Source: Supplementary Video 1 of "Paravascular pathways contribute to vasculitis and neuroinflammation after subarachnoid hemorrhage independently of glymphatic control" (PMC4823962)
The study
The authors model SAH in anaesthetised mice, mainly by injecting fresh arterial blood into the cisterna magna, and use live two-photon imaging, tissue clearing and drug or gene manipulations to study how the blood relates to later brain damage.

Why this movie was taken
It is part of the basic description of the model. The cortical middle cerebral artery region is imaged through a thinned-skull window, with imaging begun immediately after SAH induction. Green is the injected blood, labelled with FITC-dextran 2000 (FITC-d2000); red is the bloodstream, labelled with intravenous TR-d70. Mice are C57BL/6 unless otherwise noted; no treatment is mentioned for this movie. Single panel, 512 × 512 pixels. The printed clock runs from 0 to about 679 s; its zero relative to the injection is not stated. Many frames are repeats. Printed scale bar 100 µm. The video's full legend was not available, so the labels are taken from the matching figure.

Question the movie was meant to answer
Where is the injected blood label found relative to the vessels, and does its distribution change over time?

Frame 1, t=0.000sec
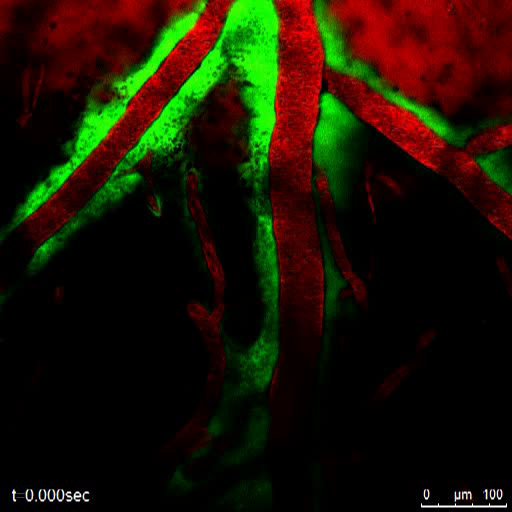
Pial vessels of the middle cerebral artery territory run over the cortex, each with a muscular wall bordered by a fluid-filled perivascular space continuous with the subarachnoid space. Normally, cerebrospinal fluid moves along these spaces, in other mouse work largely with the arterial pulse, and some follows penetrating vessels into the brain. Here, blood injected at the cisterna magna enters that fluid, and the movie asks where it goes and whether it stays.

At clock zero the blood has already reached the cortex. FITC-d2000 forms cuffs tens of micrometres wide along the large vessels, while TR-d70 fills their lumens. A thin dark line separates the two, as expected for an intact vessel wall, so the label lies outside the bloodstream. Round dark holes a few micrometres across crowd the brightest cuffs; they are probably unlabelled red cells excluding the plasma dye, suggesting that cells as well as plasma arrived. The space right of the central trunk is smoother, perhaps holding mainly plasma. One small vessel has a thin labelled rim, possibly an early route inward, but most tissue between vessels is dark at this depth. The diffuse TR-d70 at the upper edges is probably dura, whose vessels are leaky, crossing the tilted focal plane.

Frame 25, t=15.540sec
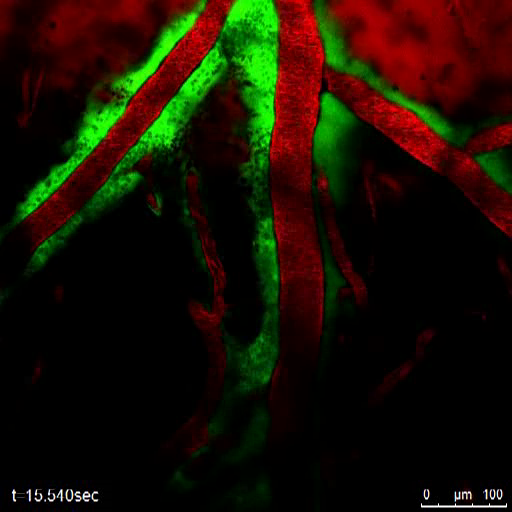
The injected blood is still flowing outside the vessels. Cell-sized dark holes, probably red cells, drift away from the fork at about 7 µm per second in the left branch's outer cuff and nearly 3 µm per second in the trunk's left cuff, which amounts to roughly 100 and 40 µm over these 15 seconds. The FITC-d2000 cuffs keep their outer limits because these spaces are already filled, so the traffic through them shows no advancing front. Moving fluid must be carrying the cells, driven by the arterial pulse, by pressure left from the injection, or by both; the movie cannot separate these.

Not every cell moves: a cluster at the margin of the left branch's inner cuff keeps its arrangement, perhaps caught in a side recess. Near the fork, the inner cuff loses some signal where it met the label beside the trunk. Red cells may have displaced labelled plasma there, but a slight focal change could also do this. The thin rim on the small vessel has not lengthened, and no label appears in the tissue between vessels.

The large vessels keep their calibre, so no constriction is evident, and TR-d70 stays inside the dark wall line.

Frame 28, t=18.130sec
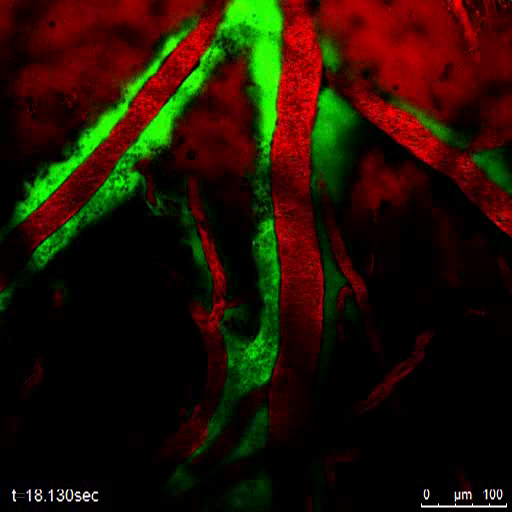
A different depth of the same deposit has come into view, so these 2.6 seconds do not show how far the blood moved; at the speeds just seen, its cells would shift only about 7 to 18 µm. TR-d70-filled dura spreads further between the vessels and hides the start of the right branch, while the distal cuffs and small vessels become brighter and sharper. A tilted section moving toward the surface explains both. Because dura lines the skull, movement of the whole head or the focus fits better than brain swelling.

The narrower cuffs and slightly slimmer lumen of the upper left branch are therefore not evidence of drainage or constriction. The distal cuff beside the trunk now clearly contains cell-sized dark holes, so red cells probably reached at least that far. Fine strands of FITC-d2000 near the small vessels may be superficial spaces newly in focus rather than blood spreading.

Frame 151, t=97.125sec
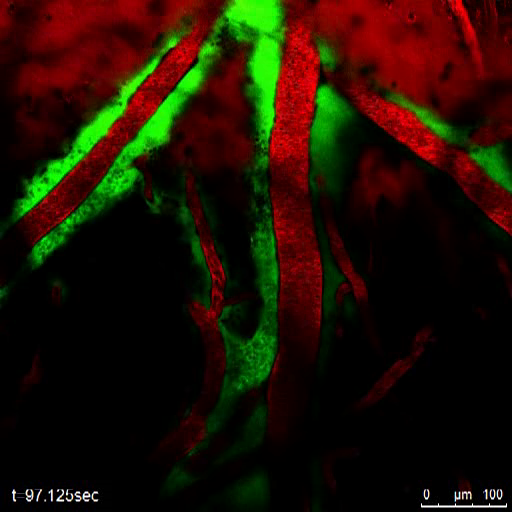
The injected blood creeps along the vessels as a slowing stream, although its outline hardly changes. Over these 79 seconds the pattern of cell-sized holes keeps moving away from the fork. In the left branch's outer cuff it slows from about 6 to 3 µm per second; in the inner cuff it moves at about 3, in the trunk's left cuff at 3 falling to 2.4, and in the distal deposit at about 1. In healthy mice, tracer particles in pial perivascular spaces average about 19 µm per second [PMC6242982], so this cell-rich fluid moves several times more slowly. Crowded red cells, raised viscosity or early clotting could resist the flow, and the drive from the injection may also be fading.

The dark cluster at the fork does not move; the inner side of an arterial fork was nearly stagnant in those healthy mice too, so cells may settle there without clot. No texture can be followed in the smooth pool right of the trunk, where FITC-d2000 dims by about a third, as does the cuff midway along the trunk. Slow depth drift or dilution could explain this, because no label appears in the adjoining tissue.

The small vessel's rim does not lengthen, the trunk changes calibre by only a few per cent, and TR-d70 stays inside.

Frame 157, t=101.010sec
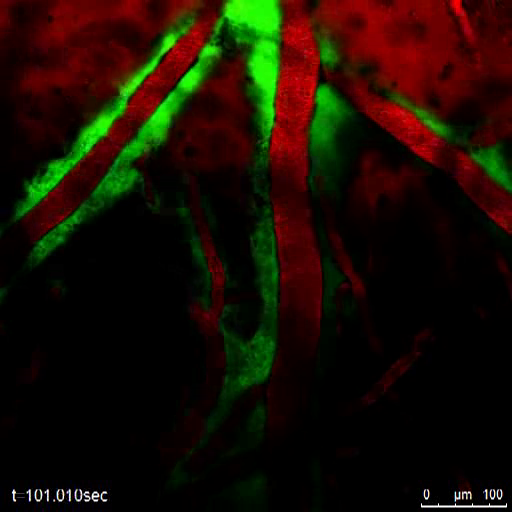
These four seconds are too short and too blurred to show the blood moving; at the 2 µm per second or so of the trunk's left cuff, its cells would advance only about one cell width. The FITC-d2000 cuffs end at the same outer limits, the rim beside the small vessel is no longer, and the tissue between vessels stays dark. The trunk and both branches keep their calibre, and the dark wall line still separates the deposit from TR-d70 in the lumen.

Both dyes fade together, most of all in the small and distal vessels, and many of the cell-sized holes blur. Lost image detail, perhaps with slight depth drift, explains this better than biology: plasma draining from the cuffs would not dim TR-d70 inside the vessels, and a fall in perfusion would not dim the label outside them. The red cells have therefore probably not lysed or left.

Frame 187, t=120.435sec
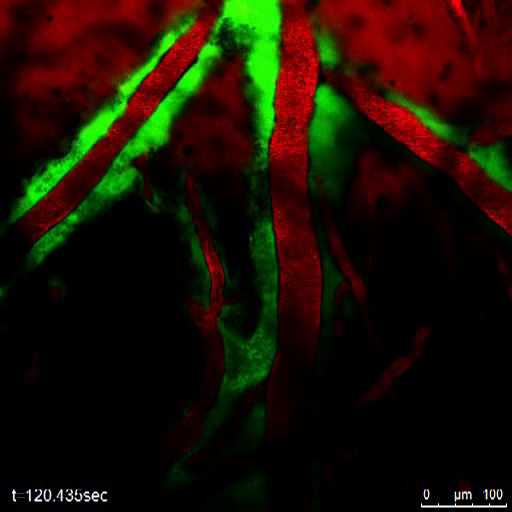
The injected blood keeps creeping within the same outline. Over these 19 seconds the hole pattern in both cuffs of the left branch and in the trunk's left cuff moves away from the fork at about 2 µm per second, some 40 µm in all, slower than in the first minute. The FITC-d2000 cuffs keep their outer limits, the small vessel's rim is no longer, and the tissue between vessels stays dark, so the label is still confined to the spaces around vessels at this depth. The cluster at the fork stays put while its neighbours slide past, so retained and moving cells lie close together.

Both dyes remain dim, but some cell-sized holes are distinct again in the left branch's cuffs. Lysed red cells could not reappear, so the preceding blur was lost image detail. The rounded pocket of label and the fine strand beside the left branch's side vessel sharpen without extending, so they probably mark space already filled.

The trunk and branches keep their calibre, with no sign of constriction, and the dark wall line still separates the cuffs from TR-d70 in the lumen.

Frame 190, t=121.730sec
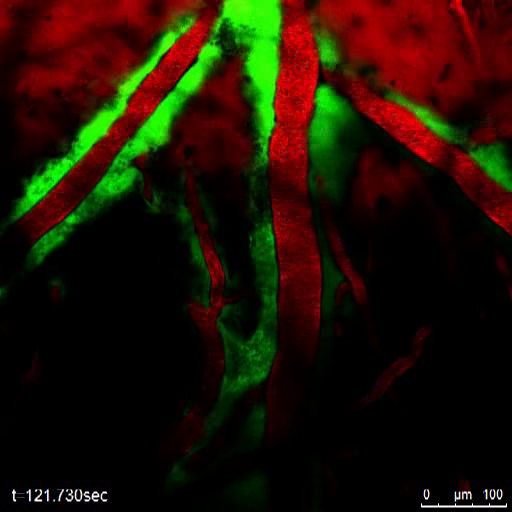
One imaging interval, 1.3 seconds, is too short to judge by eye whether the injected blood is moving. At the roughly 2 µm per second seen around this time, a red cell shifts less than half its own width, so the dark holes in the left branch's cuffs and beside the trunk look almost unchanged although the column is creeping. What the step does exclude is fast flow of cells: at the 19 µm per second typical of tracer particles in healthy mice [PMC6242982], they would jump about 25 µm, some four cell widths. Something therefore resists the flow here, perhaps cell crowding or early clot.

The fine texture of TR-d70 inside the trunk differs between frames, as expected if blood is still flowing in the lumen, though noise would contribute. Both dyes brighten together by up to a fifth in this single step, inside and outside the vessels, so this is recovered image signal rather than better perfusion or more label. The vessels keep their calibre, but heartbeat-scale wall pulsation is too fast to follow at this sampling.

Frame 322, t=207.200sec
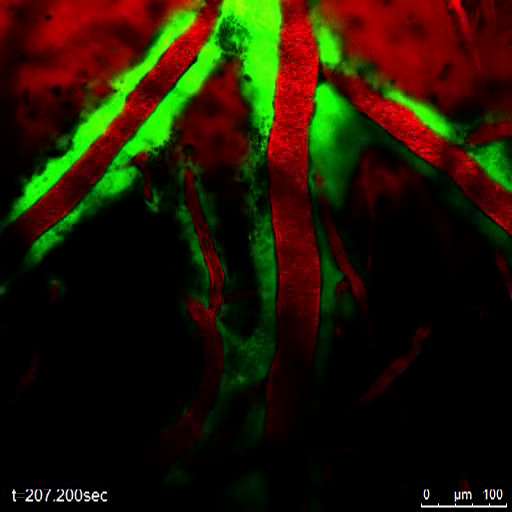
The extravasated blood slows further, and its red cells begin to jam on one side of the trunk while labelled plasma builds up on the other. Over these 85 seconds the hole pattern creeps at about 2 µm per second in the left branch and trunk cuffs. Midway along the trunk's left cuff, dark masses move in, stop against the wall and stay, and many cell-sized holes gather around them. Beyond this plug the distal deposit loses nearly half its FITC-d2000 and moves more slowly, as if cells were obstructing its supply; a shift in depth could contribute.

Right of the trunk, FITC-d2000 rises by more than half in the pool, doubles in the cuff alongside, and faintly lines the lower side of the right branch, where the space had been almost dark. Dural TR-d70 and vessel widths barely change, so real filling fits better than depth drift, and a rise on one side with a fall on the other cannot be a gain change.

Holes also come to fringe the left branch's inner cuff, and the dark clump at the fork resolves into separate stationary holes with label between them. Tissue between vessels stays dark, and the lumens show no clear constriction.

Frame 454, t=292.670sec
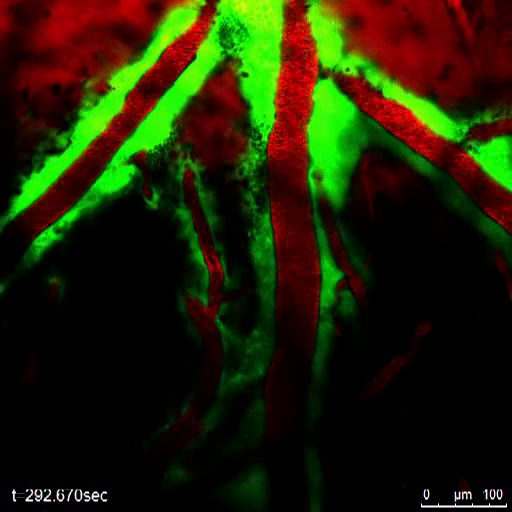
The injected blood's labelled plasma accumulates on the right side of the trunk, while on the left its cells still creep. FITC-d2000 roughly doubles over these 85 seconds in the wedge between trunk and right branch, with the bright part reaching further from the fork. It also doubles along the right branch and in the cuff down the trunk's right side, which now runs past the previously dark distal end.

TR-d70 does not rise with it and dims in the trunk, and the distal deposit on the left stays faint, so a general brightness gain is unlikely. The dural pattern and lumen widths hardly change, so depth drift can explain little of it.

On the left, holes still drift away from the fork at 1.5 to 2 µm per second in the trunk's cuff. The dark cell clusters at the fork and midway along the trunk barely move, so plasma and some cells are probably passing retained red cells through connected spaces. The tissue between vessels stays dark at this depth. The right branch's lumen looks slightly slimmer near its origin, but brighter overlying label could explain that.

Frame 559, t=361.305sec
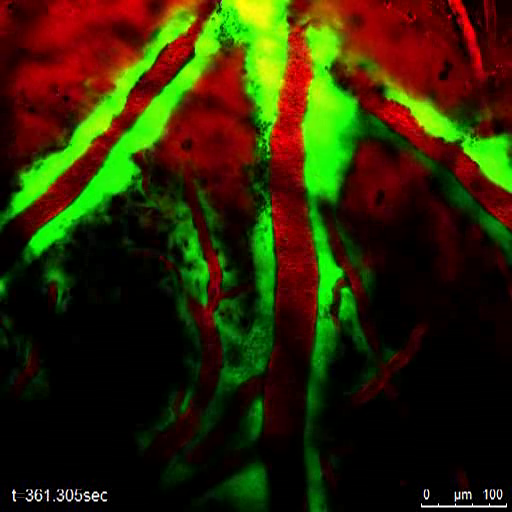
For most of this interval the injected blood fills more slowly and its creep weakens. Up to about 350 s the brightest cuffs and the wedge beside the right branch change little, partly because they are near the display limit, while FITC-d2000 still rises gently along the lower trunk. Holes in the trunk's left cuff drift away from the fork at about 1.3 µm per second, half the speed of the first minute, and the clusters at the fork and mid-trunk hold.

Within the next 12 seconds the section moves closer to the surface. TR-d70-filled dura spreads on both sides of the trunk, the upper lumens narrow while the lower trunk does not, and additional small vessels appear. Vessels cut above their widest point would look this way, so the narrowing is not evidence of vasospasm. Head or focus movement fits better than swelling.

This shallower plane shows meshes of FITC-d2000 around several small pial vessels, probably plasma among red cells or fine arachnoid strands, so blood also occupies spaces along smaller vessels. The sudden shift cannot tell when it arrived or show entry into brain tissue. Some signal in the TR-d70 channel now overlies the brightest cuffs; spill-over from intense FITC or overlying dura is likelier than leakage, but neither is tested.

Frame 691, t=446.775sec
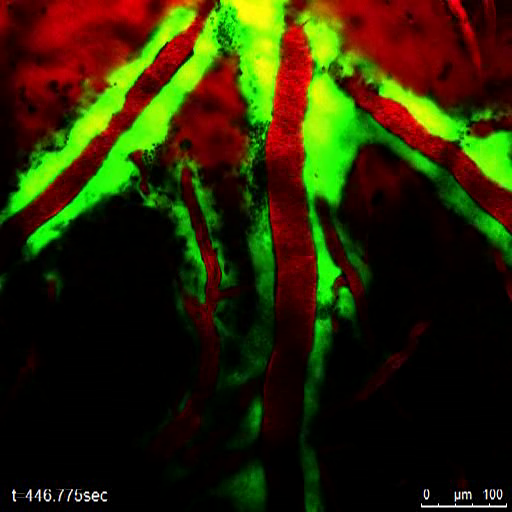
The injected blood's creep nearly stops, while the largest changes come from the section returning deeper. In the shallow view, until about 418 s, holes in the trunk's left cuff still drift away from the fork at just under 1 µm per second, and at about 0.6 after the shift. Over about 40 seconds of that view, FITC-d2000 fades by roughly a quarter to a third along the middle and lower trunk and around the small vessels. TR-d70 does not fade with it, and the dura patch spreads over the small vessels, so slow upward creep of the plane is likely, though some local loss of label cannot be excluded.

Within the next 14 seconds the dura recedes, the upper trunk and branches widen, and the meshes around the small pial vessels largely drop out of view. Arteries relaxing would not hide the dura, and plasma draining would not widen lumens, so head or focus movement explains all three, and the lost meshes are not clearance.

After this shift, a lone dark hole in the smooth pool right of the trunk, probably one red cell, keeps its place for several seconds. Plasma there is unlikely to be streaming, unless the cell is attached. The clusters at the fork and midway along the trunk also persist, consistent with packing or early clot.

The stronger label along the right branch's lower side returns with a plane still shallower than before, so it cannot establish further filling.

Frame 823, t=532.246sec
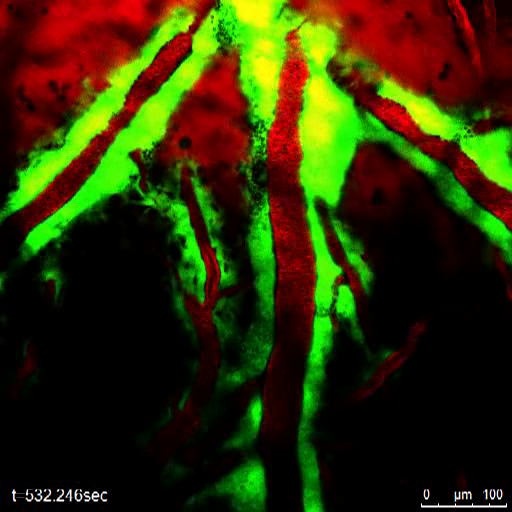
Labelled plasma keeps filling the spaces beside the trunk while the cells hardly move. Up to about 504 s the section holds its depth: dural and luminal TR-d70 and vessel widths stay level. Over the same period FITC-d2000 rises by about two fifths in the trunk's right cuff, by half at its lower end and by a quarter in the left cuff, so this is probably real filling. Holes in the left cuff drift at only 0.5 to 1 µm per second, as if red cells are nearly locked and plasma reaches past them.

Over the next 28 seconds the upper trunk's lumen tapers to a point, the right branch's origin disappears beneath label and TR-d70-filled dura sharpens, while the lower trunk keeps its width. Microarteries can constrict after SAH, but a tilted section rising through the vessel roof explains this uneven loss better. Label brightens further along the distal trunk and small vessels, but filling and depth cannot be separated in this part.

The lone dark hole in the pool, probably a red cell, stays put until about 504 s, then drops out of view as the plane shifts. A minute without displacement argues against bulk streaming there, unless the cell is tethered. Tissue between vessels remains largely unlabelled.

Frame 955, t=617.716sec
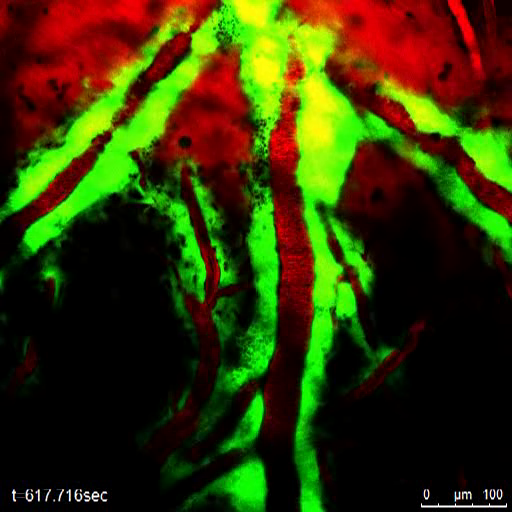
The injected blood keeps its overall layout, with its red cells almost at rest: in the trunk's left cuff any drift is now about 0.5 µm per second or less. Dural TR-d70 strengthens, side vessels off the distal trunk sharpen, and the upper trunk and left branch lumens become thin and patchy, which fits a section still creeping toward the surface. Narrowing reaches the whole trunk but unevenly: the upper lumen loses over two fifths of its width, while the middle goes from roughly 45 to 40 µm and the lowest part loses about a tenth. The gradient suits a tilted plane leaving the vessel progressively; early constriction or compression of the lower trunk cannot be excluded, though neither would bring up the dura and side vessels. The small pial vessel keeps nearly its width.

The clearest gain is in the distal deposit left of the trunk, where FITC-d2000 more than doubles and forms a honeycomb around cell-sized dark centres. This is probably plasma between packed red cells, supporting cell arrival well along the vessel, with real filling and depth change mixed. Label also becomes clearer beside the small oblique vessel right of the trunk, without showing whether it newly arrived. Deeper tissue entry cannot be judged at this shallow plane.

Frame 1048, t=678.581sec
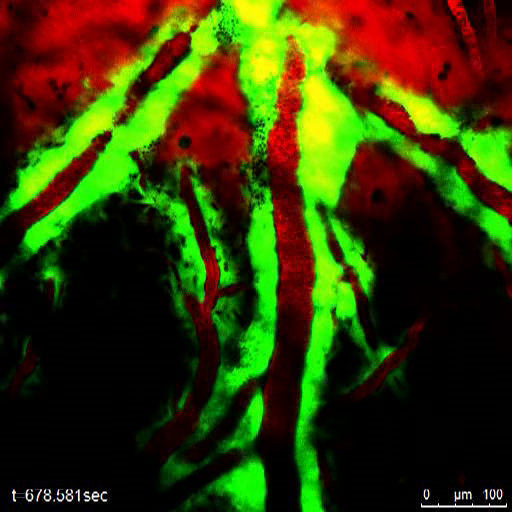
Injected plasma is probably still collecting slowly within the distal deposit, which otherwise stays in place. Left of the trunk, the FITC-d2000 honeycomb brightens by about a third over a minute. Its cell-sized holes reshuffle and drift at roughly 0.5 µm per second, so this part is loosely packed rather than fixed, and many fade as label closes over them or reaches the display limit. The dural TR-d70 barely changes, which favours local filling, but the side vessels also sharpen, so depth drift is not excluded.

The upper trunk's lumen becomes wider and more continuous while the left branch's pinched segment stays interrupted. A slight change in the tilt of the section fits this better than opposite vessel responses, and it weakens the case for sustained constriction there.

The cell clusters at the fork and midway along the trunk persist, and the creep along the trunk's left cuff has fallen to about a tenth of its early speed. FITC-d2000 remains outside the vessel walls, in perivascular and adjoining subarachnoid spaces, without gross clearance. The brightest cuffs also carry strong signal in the TR-d70 channel, probably spill-over or dura, so these late frames alone cannot prove that the walls stay tight. Entry into deeper tissue remains untested here.

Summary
Blood injected at the cisterna magna occupies the spaces around pial vessels, outside their walls, by clock zero. FITC-d2000 cuffs the large vessels, and cell-sized dark holes, probably red cells, show that cells as well as plasma arrived. At first this blood flows away from the fork, at about 7 µm per second in the left branch's outer cuff and nearly 3 in the trunk's left cuff. It slows to about 2 µm per second by 100 to 200 s and to less than 1 after 366 s. A cluster at the fork is fixed from about 20 s. Between 122 and 207 s cells jam midway along the trunk's left cuff; the deposit beyond dims, while plasma accumulates right of the trunk and along the right branch. Filling continues, clearly between 447 and 504 s. Depth shifts near 18, 350, 418 and 504 s expose or hide dura and small vessels and mimic narrowing. By 679 s label fills the distal cuffs and lines several small vessels, with no gross clearance.

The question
The movie answers the location clearly: throughout, FITC-d2000 forms cuffs outside vessel walls, in perivascular and adjoining subarachnoid spaces. Its distribution does change, in two ways. The cells creep along the vessels and nearly stop, and the label increases. The best evidence for filling is 123 to 293 s, when depth is stable: label right of the trunk rises about fourfold while the distal deposit on the left falls by over a third, so gain cannot explain it. The later increases at 447 and 679 s are partly depth change, and clipping prevents measurement in the brightest cuffs. Most tissue between vessels stays dark, but one shallow plane cannot test entry along penetrating vessels, and the arrival itself preceded recording.

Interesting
1. The perivascular blood column decelerates about tenfold over 11 minutes in the trunk's left cuff, and clusters become fixed at the fork and mid-trunk. Healthy spaces carry tracer particles at about 19 µm per second [PMC6242982]. Cells may be packing, being trapped by fibrin, or losing the drive from the injection. Sure of the slowing, unsure of clotting. Test with labelled fibrinogen, with and without thrombin inhibition, and with plasma or saline injected at the same volume.

2. The middle trunk's lumen narrows from roughly 52 µm (0 s) to 46 µm (447 s) and 40 µm (679 s), and the lower trunk narrows about a tenth late. Pial arterioles were constricted three hours after SAH in another mouse model, in association with perivascular blood [PMC8395146]. Depth remains a strong alternative here. Low confidence. Test with repeated z-stacks, wall labelling, saline-injected controls and a vasodilator.

3. Filling is uneven: from 122 to 293 s the right side of the trunk brightens while the left distal deposit dims beyond the mid-trunk plug, then brightens late. Cells may obstruct one channel and divert plasma to its neighbour. Moderate confidence in the pattern, low in the cause. Test with volumetric imaging and microsphere tracking after the blood arrives. Late signal in the TR-d70 channel over the brightest cuffs, probably spill-over or dura, would need single-dye controls to exclude leakage.

